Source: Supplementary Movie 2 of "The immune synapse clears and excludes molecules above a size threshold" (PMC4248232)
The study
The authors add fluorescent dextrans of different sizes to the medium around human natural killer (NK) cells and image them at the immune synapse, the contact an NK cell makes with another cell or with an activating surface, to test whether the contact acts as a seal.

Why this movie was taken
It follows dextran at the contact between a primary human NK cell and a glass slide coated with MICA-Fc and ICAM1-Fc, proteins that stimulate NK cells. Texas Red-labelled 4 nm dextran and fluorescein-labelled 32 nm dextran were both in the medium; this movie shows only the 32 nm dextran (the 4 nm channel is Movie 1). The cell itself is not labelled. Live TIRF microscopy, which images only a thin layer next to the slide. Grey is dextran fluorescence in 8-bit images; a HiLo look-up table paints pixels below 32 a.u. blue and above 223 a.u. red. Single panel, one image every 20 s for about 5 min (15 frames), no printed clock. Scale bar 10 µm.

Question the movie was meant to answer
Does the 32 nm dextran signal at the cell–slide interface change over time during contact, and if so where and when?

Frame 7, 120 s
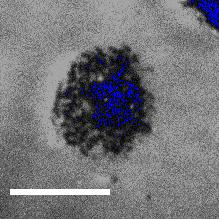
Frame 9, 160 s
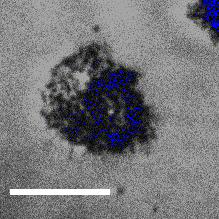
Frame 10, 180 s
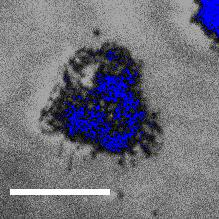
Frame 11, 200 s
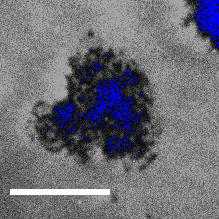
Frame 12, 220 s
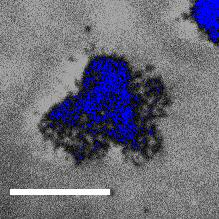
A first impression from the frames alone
Depth of dextran loss keeps growing after outline and close coverage have nearly stopped growing. Spreading, close coverage and deepest loss run on separate clocks. The outline is near full width by 120 s. The area under 40% of the medium changes only from about 73 to 76-81 µm² between 200 and 280 s. The below-threshold zone instead goes from fragments at 200 s to about 33 µm² at 220 s, 51 µm² at 240 s and a nearly unbroken body by 260-280 s. This suggests (inference) that cleft narrowing is a separate, later step than adhesion and spreading, for example bond accumulation, glycocalyx removal or actin pressing. If so, a cell could be spread and attached for minutes before its cleft closes to large molecules. Medium dimming of nearly a fifth after 160 s inflates the late threshold crossing, but most of the 220-240 s jump came with only a few percent dimming.

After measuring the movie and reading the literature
Large molecules leave the contact after cell spreading
In the one whole cell filmed, the large sugar probe under the cell kept disappearing for over a minute after the cell had nearly stopped spreading, a delay that the paper itself plots and reports for some of its six cells.

The tests that would settle mechanism cannot be run here: there is no raw data, no independent height measurement and no second whole cell. What can be tested is whether large-dextran loss continues after spreading. In the one whole cell (1 of 1), it does.

The display was decoded first. Greys appear stretched so that 32 a.u. is black and anything at or below it is blue. Reading displayed brightness as intensity misleads, and it produced the reader's flat '<40%' area, which really rises from 42 to 66 um2 between 200 and 280 s. Simulated frames were recovered correctly. Over the same period the outline goes from 97 to 98 um2, while the area below 30% of the local medium rises from 16 to 54 um2. In a fixed 47 um2 region the 32 nm signal falls from 0.40 at 120 s to 0.21 at 280 s. Medium dimming is divided out. Part of the jumpiness is frame-wide, since a neighbouring cell varies too; subtracting it leaves a fall, though the neighbour sits near the display floor and the fall shrinks with a high fill value.

Is this loss selective for large molecules? The same cell's 4 nm movie gives a mixed answer. The 4 nm signal falls as well, from 0.64 to 0.58, in step with 32 nm (r = 0.81). But its fall, 0.050 from early to late frames, is less than half of the 0.117 expected if both probes simply followed gap height. The estimate leans on slopes that vary from 0.45 to 0.82 and on an unknown 4 nm background. Partial selectivity is favoured, not shown. Newly cleared ground borders ground already cleared and lies well inside the outline, so the zone grows outward from a core. Pocket narrowing and slow escape of trapped dextran both fit. Bond build-up, glycocalyx removal and actin pressing are untested.

The source paper already plots the finding. Supplementary Fig. 6 gives six cells: by eye, two show clearance jumping at nearly constant contact area, including the panel that matches this cell (20 to 73 um2 between 3 and 4 min, contact 85 to 82); two lag mildly; two follow contact area. The text reports 'a slight delay' in some cells and concurrent clearance in others. Fig. 4f shows 32 nm still falling after 4 nm levels off. Actin drugs were tested only on formed conjugates.

The observation is confirmed with corrected numbers. A separate late step fits this cell but is not general, its cause is unknown, and the delay is in print. What remains new is small and comes from one cell.

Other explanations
1. General narrowing of the gap, seen by both probes. For: the 4 nm signal falls too, with r = 0.81, its area below 60% grows from 26-30 to 38 um2, and its fall relative to the neighbour is 0.053. Against: the fall is about 40% (early to late) or a third (after 180 s) of that predicted. About 25%, raised from 10%.
2. Slow escape of trapped dextran from a gap already closed. The outward growth from an inner core does not show which. Not separable here; about 30% as a component.
3. Threshold display plus medium dimming (about 14%, 160 to 280 s). For: raw sub-32 area rises fivefold from 200 s, against 3.4-fold for the medium-relative <30% area. Against: medium-relative measures still change. It exaggerates the jump; under 5% as sole cause.
4. Frame-wide gain, focus or offset. For: the neighbour co-varies (0.30 at 120 and 160 s, 0.22 at 180, 0.25 at 200). Against: neighbour-subtracted excess still falls, with the floor caveat. About 5%.
5. One shared clock, with lag only in edge-to-centre coverage. For: 2 of 6 plotted cells follow contact area. Against: 2 of 6, including this one, do not. About 15%, overlapping the main reading.

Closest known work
Nearest: PMC4248232 (source paper, opened). Same cell, same measure, delay plotted and stated. What is left as new is only normalised depth in a fixed region, the inside-out growth of the cleared zone, and the slope test against the 4 nm channel, all from one cell.
PMC7091464 (opened at selected passages): size-dependent exclusion of anchored quantum dots from model contacts; no post-spreading delay in the passages read.
PMC4361759 (opened at selected passages): T cells make transient contacts for about 1 min before spreading, an earlier stage; it warns against reading height from TIRF brightness.
PMC6504115 (opened at selected passages): model of fluid slowing close contact; no NK data in the passages read.
PMC10036606, PMC8222282: abstract openings only; CD45 exclusion at microvillar contacts.

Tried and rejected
Counting blue pixels by colour and reading displayed brightness as intensity: rejected, since the stretch makes the lowest intensities brighter than slightly higher ones. Censored-Gaussian fits gave negative means. The neighbour's visible corner is dark at 40 s, but its landing time is unknown, so it is not a timing control. My first report's claim that 4 nm hardly changes was too strong: it falls by 0.05-0.06, correlated with 32 nm. A trial 40 a.u. offset on the 4 nm channel gave 0.169 predicted and 0.072 seen, so the direction held, but the true offset is unknown. Needed and not possible here: raw 16-bit data, membrane or reflection imaging of the same cell, more cells, and drugs or blockade during the lag. Six searches gave no other post-spreading dextran time course.

